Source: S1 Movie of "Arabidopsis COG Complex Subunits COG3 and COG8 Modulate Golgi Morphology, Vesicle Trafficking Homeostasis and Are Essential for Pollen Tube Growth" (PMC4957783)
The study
The authors use T-DNA insertion mutants, fluorescent fusion proteins and microscopy to ask what COG3 and COG8, subunits of the conserved oligomeric Golgi (COG) complex, do in Arabidopsis thaliana pollen. In yeast and mammalian cells this complex is implicated in tethering transport vesicles. Pollen tubes elongate only at their tip.

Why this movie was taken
It is part of the basic description of where the COG3 protein is in pollen. The caption gives the sample as wild-type pollen tubes. Green is COG3 fused to green fluorescent protein (COG3-GFP); the text describes this fusion as driven by the pollen promoter LAT52, and the movie is presumably of that construct. Single panel, one green channel, no second marker. Time-lapse movies in the paper were taken on a spinning-disc confocal. There are 20 frames; the printed clock runs from 2.9 s to 58.2 s, so about 2.9 s apart. Scale bar 10 µm.

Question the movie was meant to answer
How is COG3-GFP distributed inside a living pollen tube, and does the signal change position over time, and if so, how?

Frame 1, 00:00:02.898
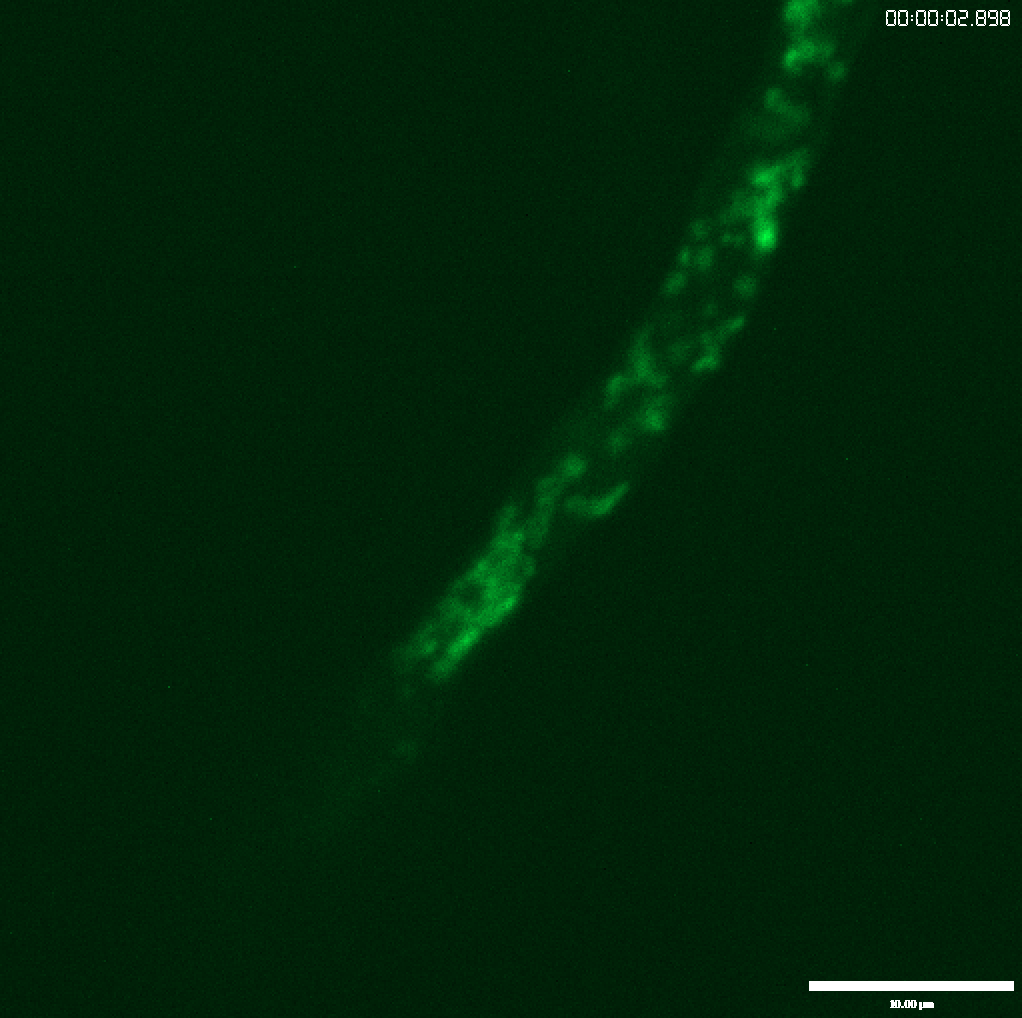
A pollen tube is a single cell that grows only at its tip, where secretory vesicles deliver wall material and membrane. Many separate Golgi stacks in the shank process this cargo, and in pollen tubes generally, myosin carries organelles along actin bundles, typically tipward near the cortex and back through the centre. In yeast and mammals, COG tethers vesicles that return Golgi enzymes to earlier cisternae. The movie asks which structures carry COG3 in a living tube and whether they move.

At this moment COG3-GFP is concentrated on many discrete bodies, with only a weak haze between them, so most of the visible protein seems to be bound to membranes rather than free in the cytosol. Many bodies are about 1 µm across, about right for plant Golgi stacks seen face-on or edge-on. The bars of up to about 3 µm could be neighbouring stacks that are not resolved, or stacks smeared by movement during exposure. Golgi identity remains an inference without a second marker.

The bodies are scattered along the shank and crowd together toward the presumed tip end, beyond which COG3-GFP falls to a faint haze. This haze runs on for about 10 µm, spreads wider than the sharp part of the tube and shows no rounded apex. The tube is therefore probably leaving the focal plane there, although a vesicle-rich apex that excludes large organelles may lie farther out. One frame cannot show motion.

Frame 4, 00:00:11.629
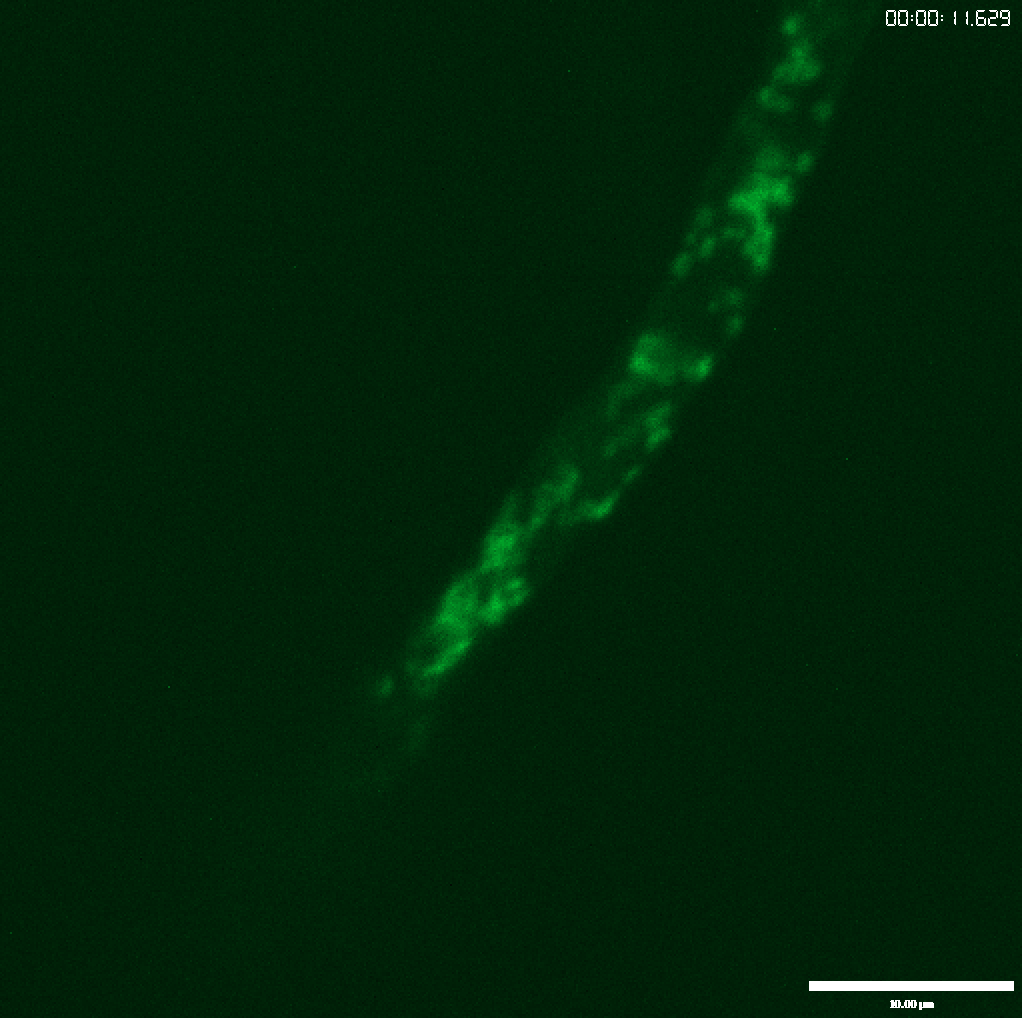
COG3 stays on discrete bodies while the tube rearranges them, so the protein appears to travel with its organelles. Over nearly 9 s, bodies move by different amounts inside a stationary tube outline, which rules out simple drift. One body at the front of the crowded zone separates and advances about 2 µm, roughly 0.2 µm/s, and a flank body farther back in the shank covers a similar distance tipward. On the opposite flank three neighbours slip back by about 0.9 µm each, and a faint patch beyond the front retreats by about 1 µm, so traffic already runs both ways. Unequal speeds and directions suggest that some organelles are being carried along actin, probably by myosin, while others are paused or crowded. Faster ones could be missed at this sampling.

A curved bar on the flank keeps its place, though it changes shape, so for that one adjacent stacks fit better than motion smear. The faint zone beyond the crowd persists; the tip itself is not visible, so growth cannot be judged.

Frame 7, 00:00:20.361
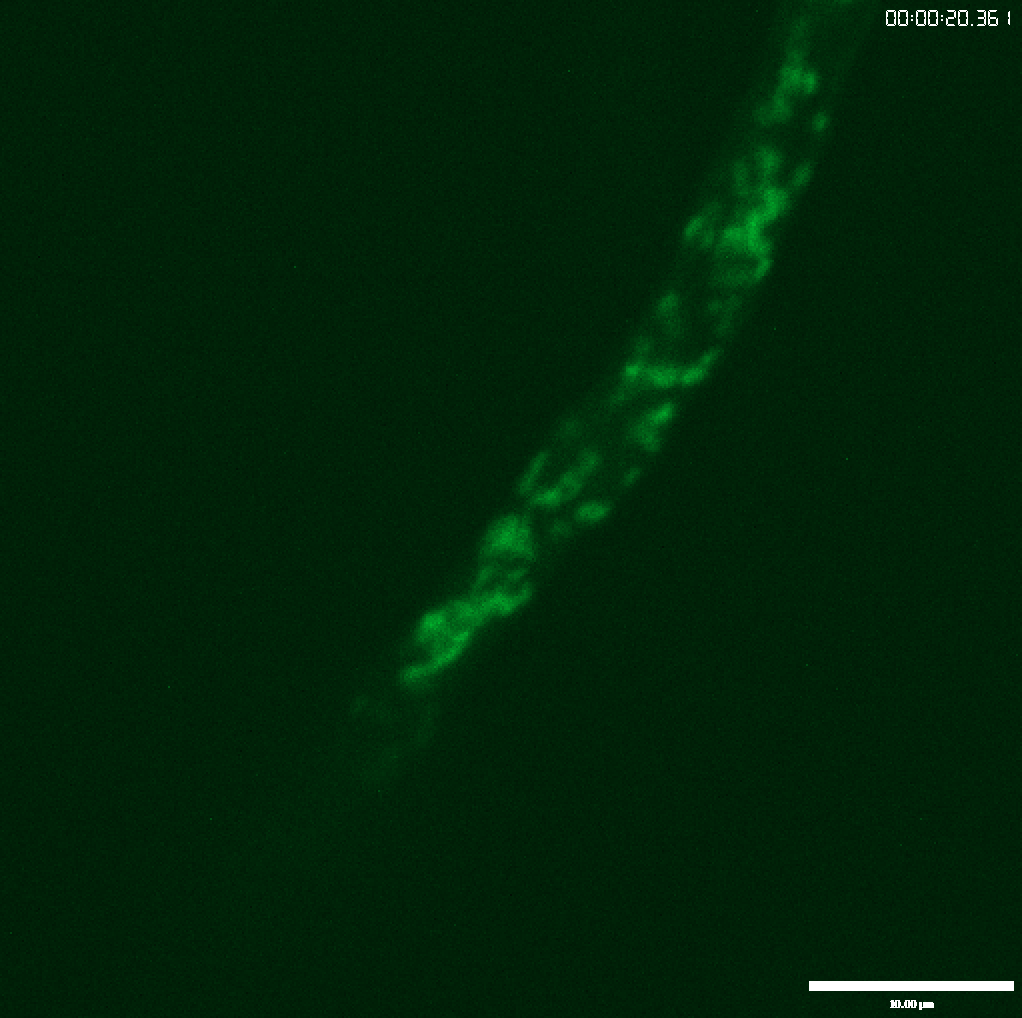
The tube is moving COG3-bearing organelles in both directions at once. Along one flank, bodies at three levels of the shank shift away from the tip by about 1 to 2 µm, mostly in the last 6 s (roughly 0.3 µm/s), while some bodies near the opposite flank farther back creep tipward by under 1 µm. A simple reverse fountain would carry both flanks tipward, so this slice may be off-centre or cross actin bundles of opposite polarity.

In mid-shank, a ring-like group and a separate body become linked by an arc nearly spanning the tube within 3 s; it then holds its place. These may be stacks gathered against an unlabelled vacuole or nucleus, though a shift in focus could also reveal them.

The lead body advances another 1.5 µm or so but dims, probably leaving focus rather than losing COG3. Haze between bodies stays weak, so there is no sign of COG3 being released into the cytosol.

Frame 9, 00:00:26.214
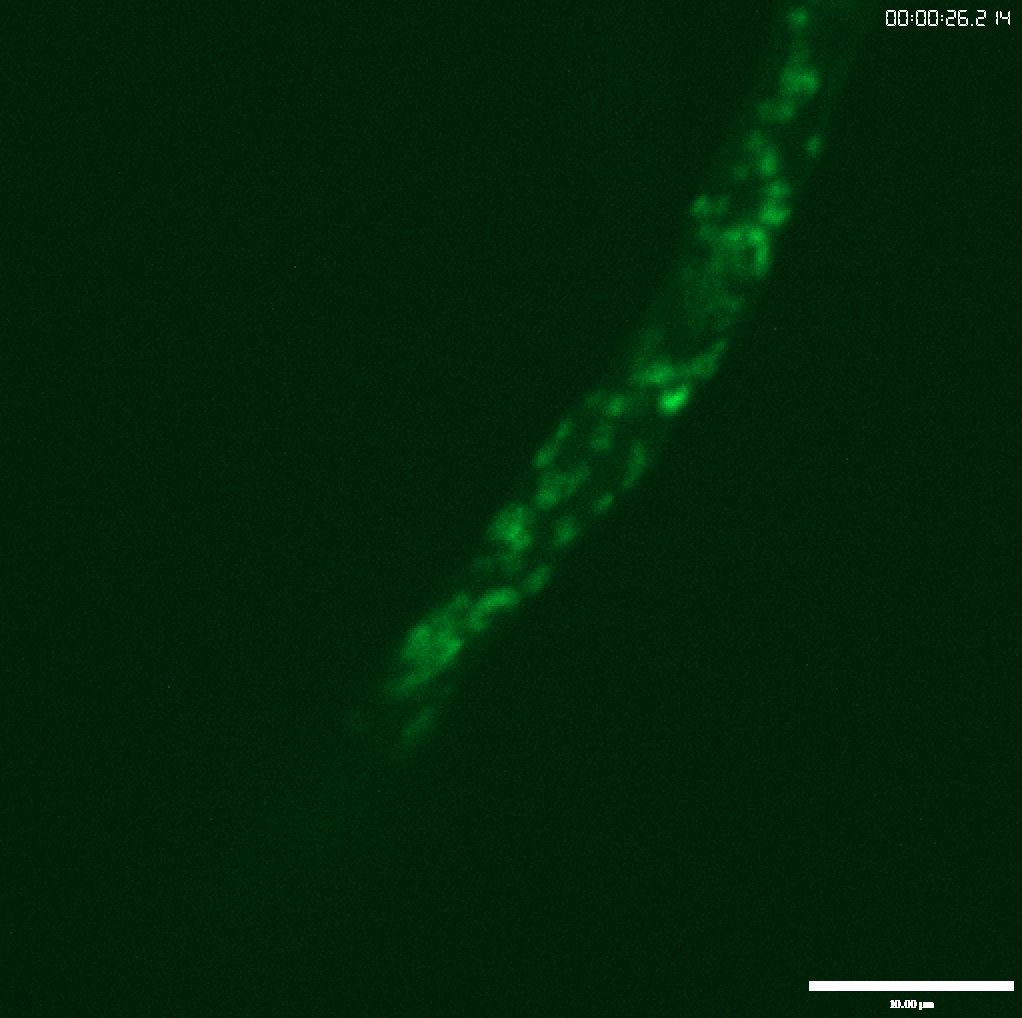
The tube keeps both directions of transport running, but they do not sort by flank: COG3 bodies now move away from the tip along both edges. On the flank that was already returning, a bar retreats about 1.8 µm in 6 s (roughly 0.3 µm/s). On the opposite flank, which had carried tipward traffic, several bodies slip back by about 0.7 µm, yet between two of them a body just tipward of the arc creeps forward by about 1 µm. Closely spaced actin bundles of opposite polarity could explain this, although the slow bodies may simply be jostled.

Beyond the crowd, a faint body strengthens as it moves back toward the shank by about 2 µm (roughly 0.4 µm/s). Some COG3 organelles thus enter and leave this zone, so it is probably not all organelle-excluding apex.

The bar on the faster flank resolves into two bodies within 3 s, as expected of neighbouring stacks passing or stretching during exposure. The arc stays put, but haze replaces the bodies behind it, which weakens the idea of a vacuole there and fits stacks leaving focus. The brightest body, just tipward of the arc, compacts, probably through focus or clustering rather than new COG3 recruitment.

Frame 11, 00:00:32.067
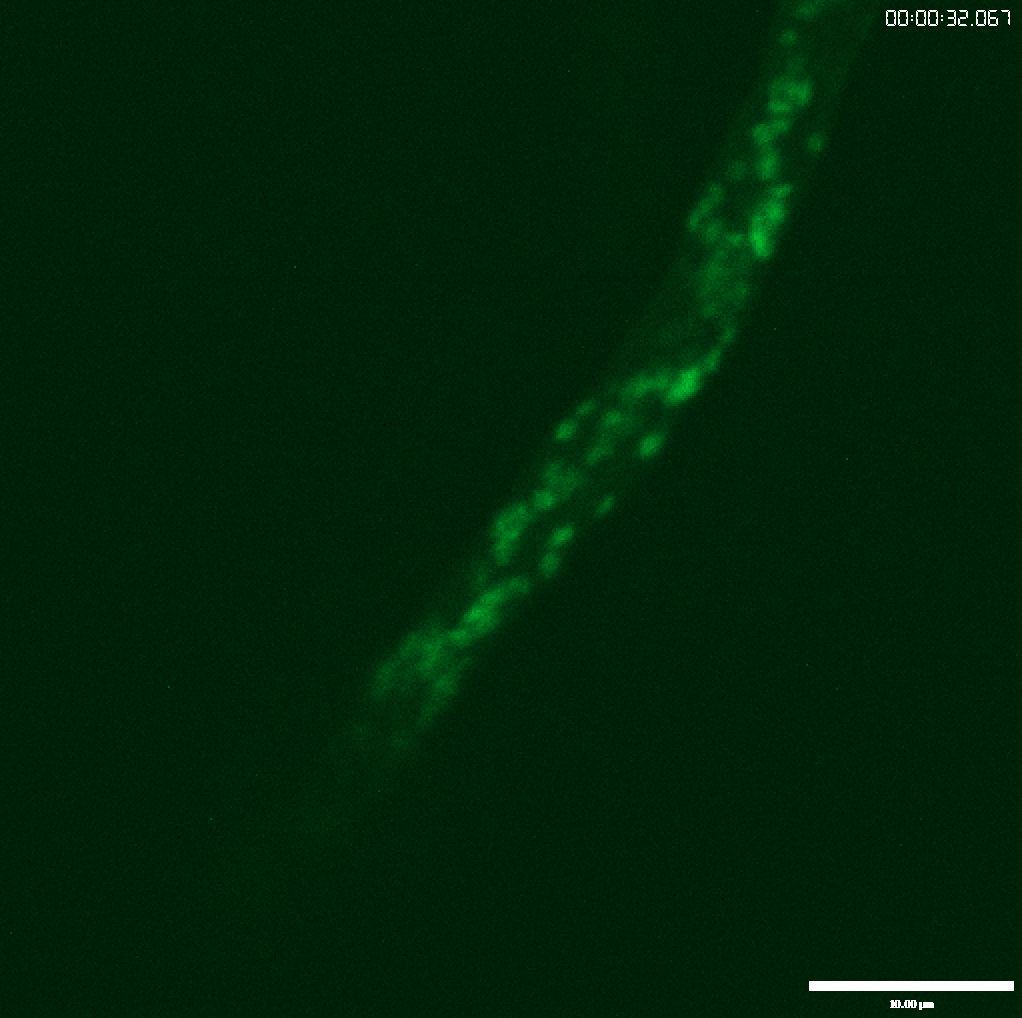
The tube is circulating COG3 bodies through the crowded zone. The faint body beyond the crowd keeps moving back, covering about 2 µm in 6 s (0.3 to 0.4 µm/s), and rejoins the crowd along one flank, while bodies on the other side of the crowd spread tipward by about 1 to 2 µm. This supports two-way exchange of organelles there, though the crowd also dims by about a tenth, probably because some bodies leave focus.

Motion in the shank is selective: two bodies on the same flank retreat by about 1 µm, and the two between them barely move. Drift would move all four together, so some are probably engaged on actin while others are paused or tethered.

The brightest body moves back by nearly 1 µm and meets the arc, whose opposite arm slips slightly tipward. About 8 µm farther back, a hook-shaped group near the bend closes up into a bar. Arc and hook therefore both look like changing groups of stacks rather than the rim of a fixed compartment.

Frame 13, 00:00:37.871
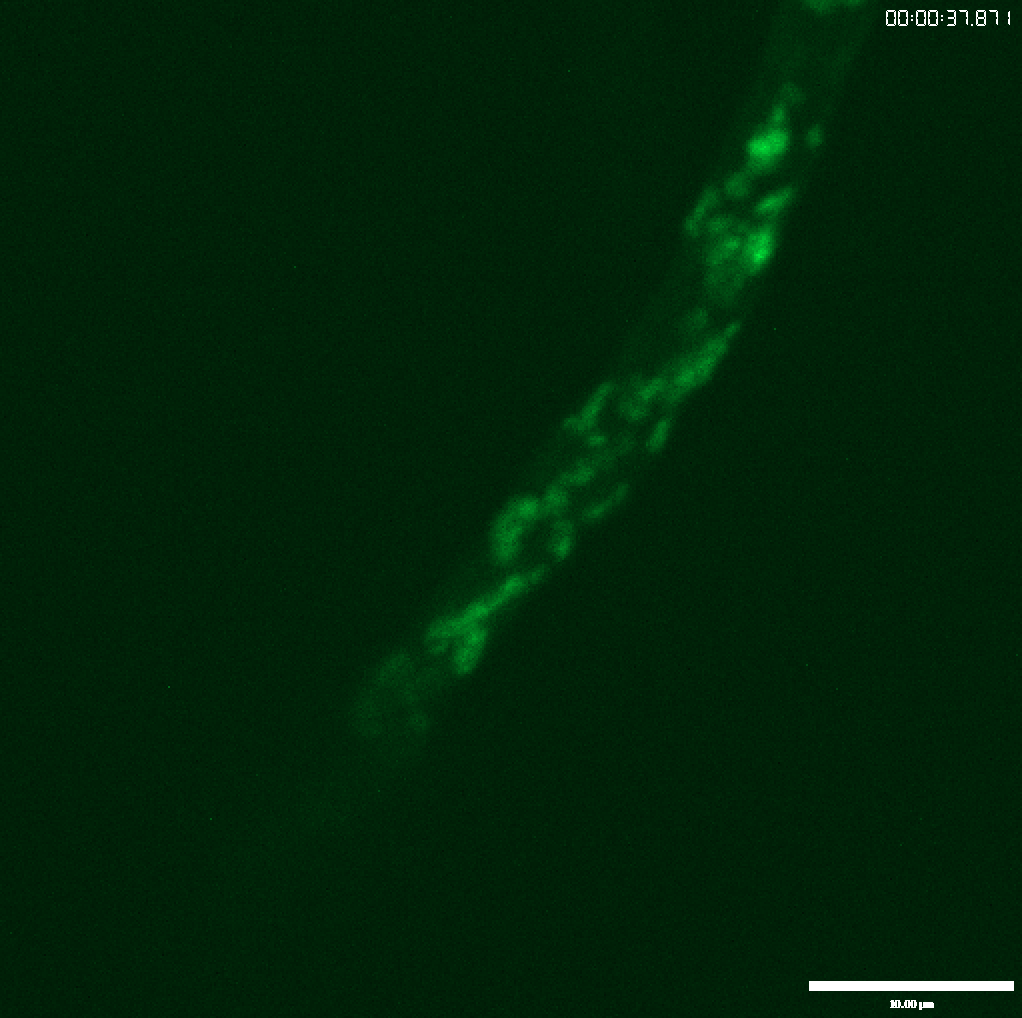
The tube now separates its traffic by region: in this slice COG3 bodies come tipward in the far shank and mostly return from the front half. In the far shank a group advances by roughly 2 µm and gathers into one bright cluster while a neighbour at the edge stays put, so crowding or focus explains the brightness more simply than new COG3 recruitment.

At the front, a body on the returning side travels back about 2.5 µm (0.4 to 0.5 µm/s) into the crowd, with a fainter one following. Four bodies along the same flank retreat by about 0.5 to 1.5 µm, including the two that had barely moved, so their pause was temporary. Behind the returning body, others line up in a thin file about 5 µm long, perhaps along one actin bundle.

The arc loosens as its brightest part spreads back along the flank and dims, confirming it was a passing group. The opposite side of the front fades, probably through focus; tipward flow may likewise lie outside this slice.

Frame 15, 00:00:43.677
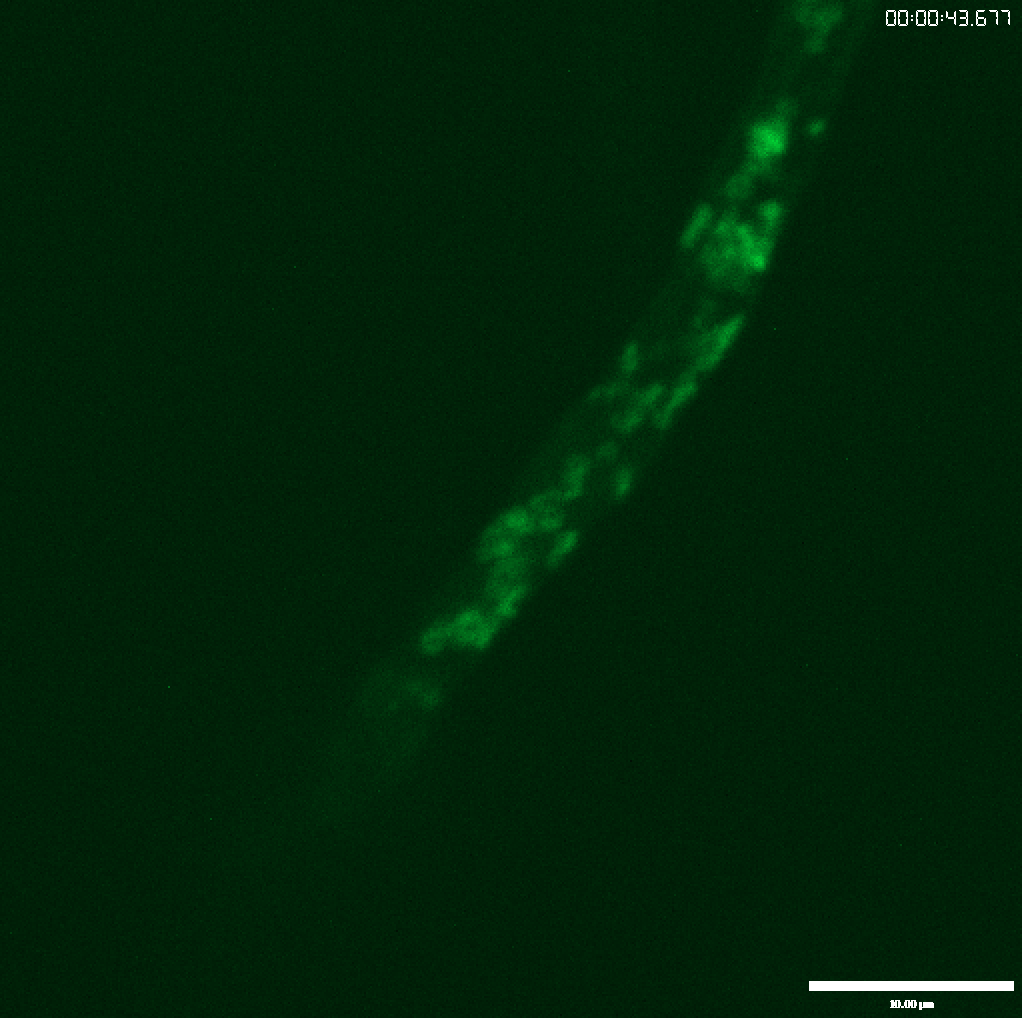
The tube keeps returning COG3 bodies through its front half, but the tipward movement in the far shank is slowing. There a fresh COG3 group enters from behind and a bar on one edge advances by about 0.8 µm, while bodies on the opposite edge gain less than 0.5 µm and a small one among them slips back by about 0.5 µm. In the front half several bodies return by about 1 to 2 µm (0.2 to 0.3 µm/s), including the faint one beyond the crowd.

Transport remains stop-and-go. The bright far-shank cluster that had advanced now barely moves, and one flank body near the front stays put while those behind it retreat, as expected if stacks attach to and detach from actin independently.

A bar on the opposite flank stretches and then splits as its rear part moves back, which fits neighbouring stacks being pulled apart. The thin file bunches up and bends into the crowd behind it, so any shared track was used only briefly. COG3 stays on discrete bodies throughout these rearrangements.

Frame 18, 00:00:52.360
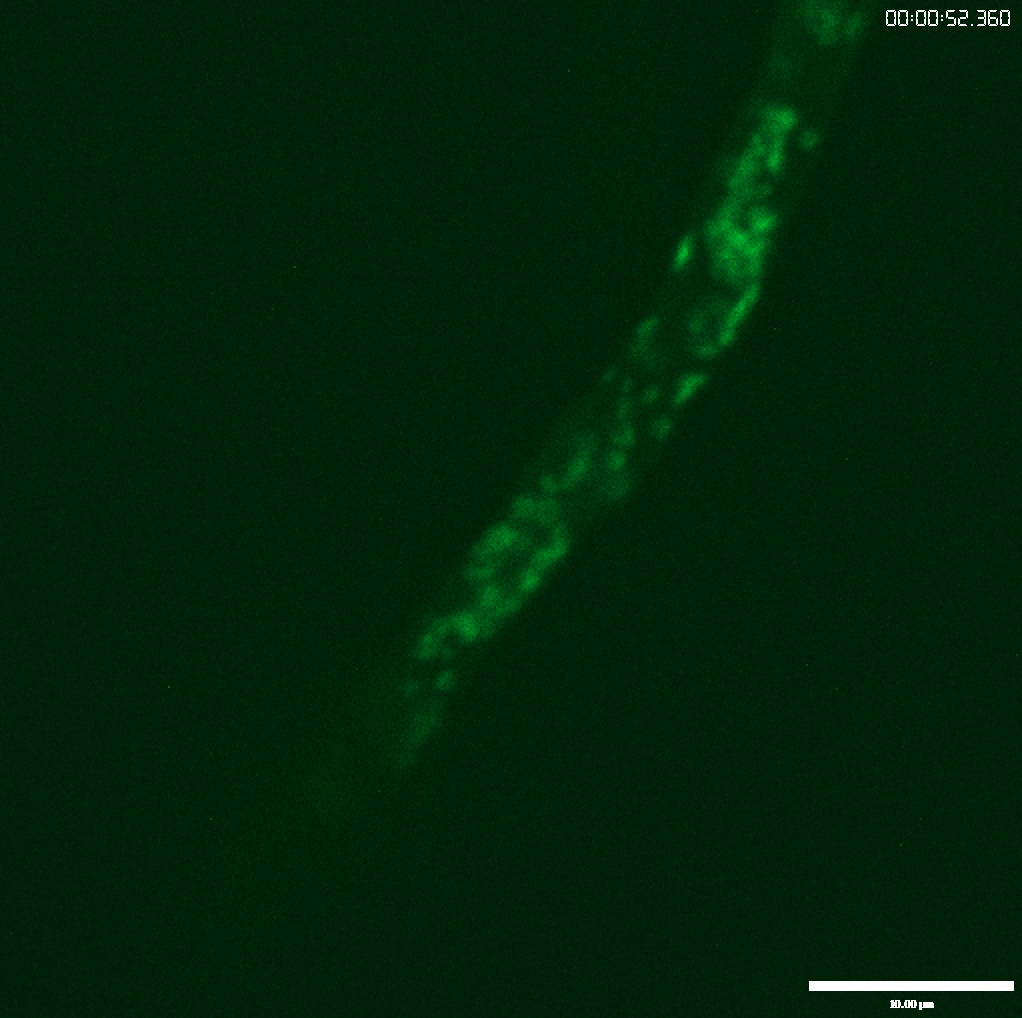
The tube's division of traffic by region breaks down: counterflow now appears within both halves. In the shank, one flank body advances about 1.5 µm in 9 s while a bar on the opposite flank, slightly tipward, retreats by about as much. Farther forward, a small group opens into a file extending tipward while bodies on either side move back, as expected if neighbouring actin bundles differ in polarity.

The bright far-shank cluster spreads into a chain and dims, reaching the next cluster, while the COG3 signal summed over that stretch falls by only about 6%. This supports crowding of COG3-bearing bodies, rather than new recruitment, as the cause of its earlier brightness.

Beyond the crowd, two faint bodies resolve and one returns about 1 µm. A faint streak appears still farther tipward, about where COG3 bodies lay in the first 20 s. Its blur suggests an organelle partly out of focus, so the streak does not show that COG3 organelles are pushing deeper toward the tip. The crowd's bodies now outline a darker centre of roughly 2 µm², which could be a passing arrangement or an unlabelled organelle between them.

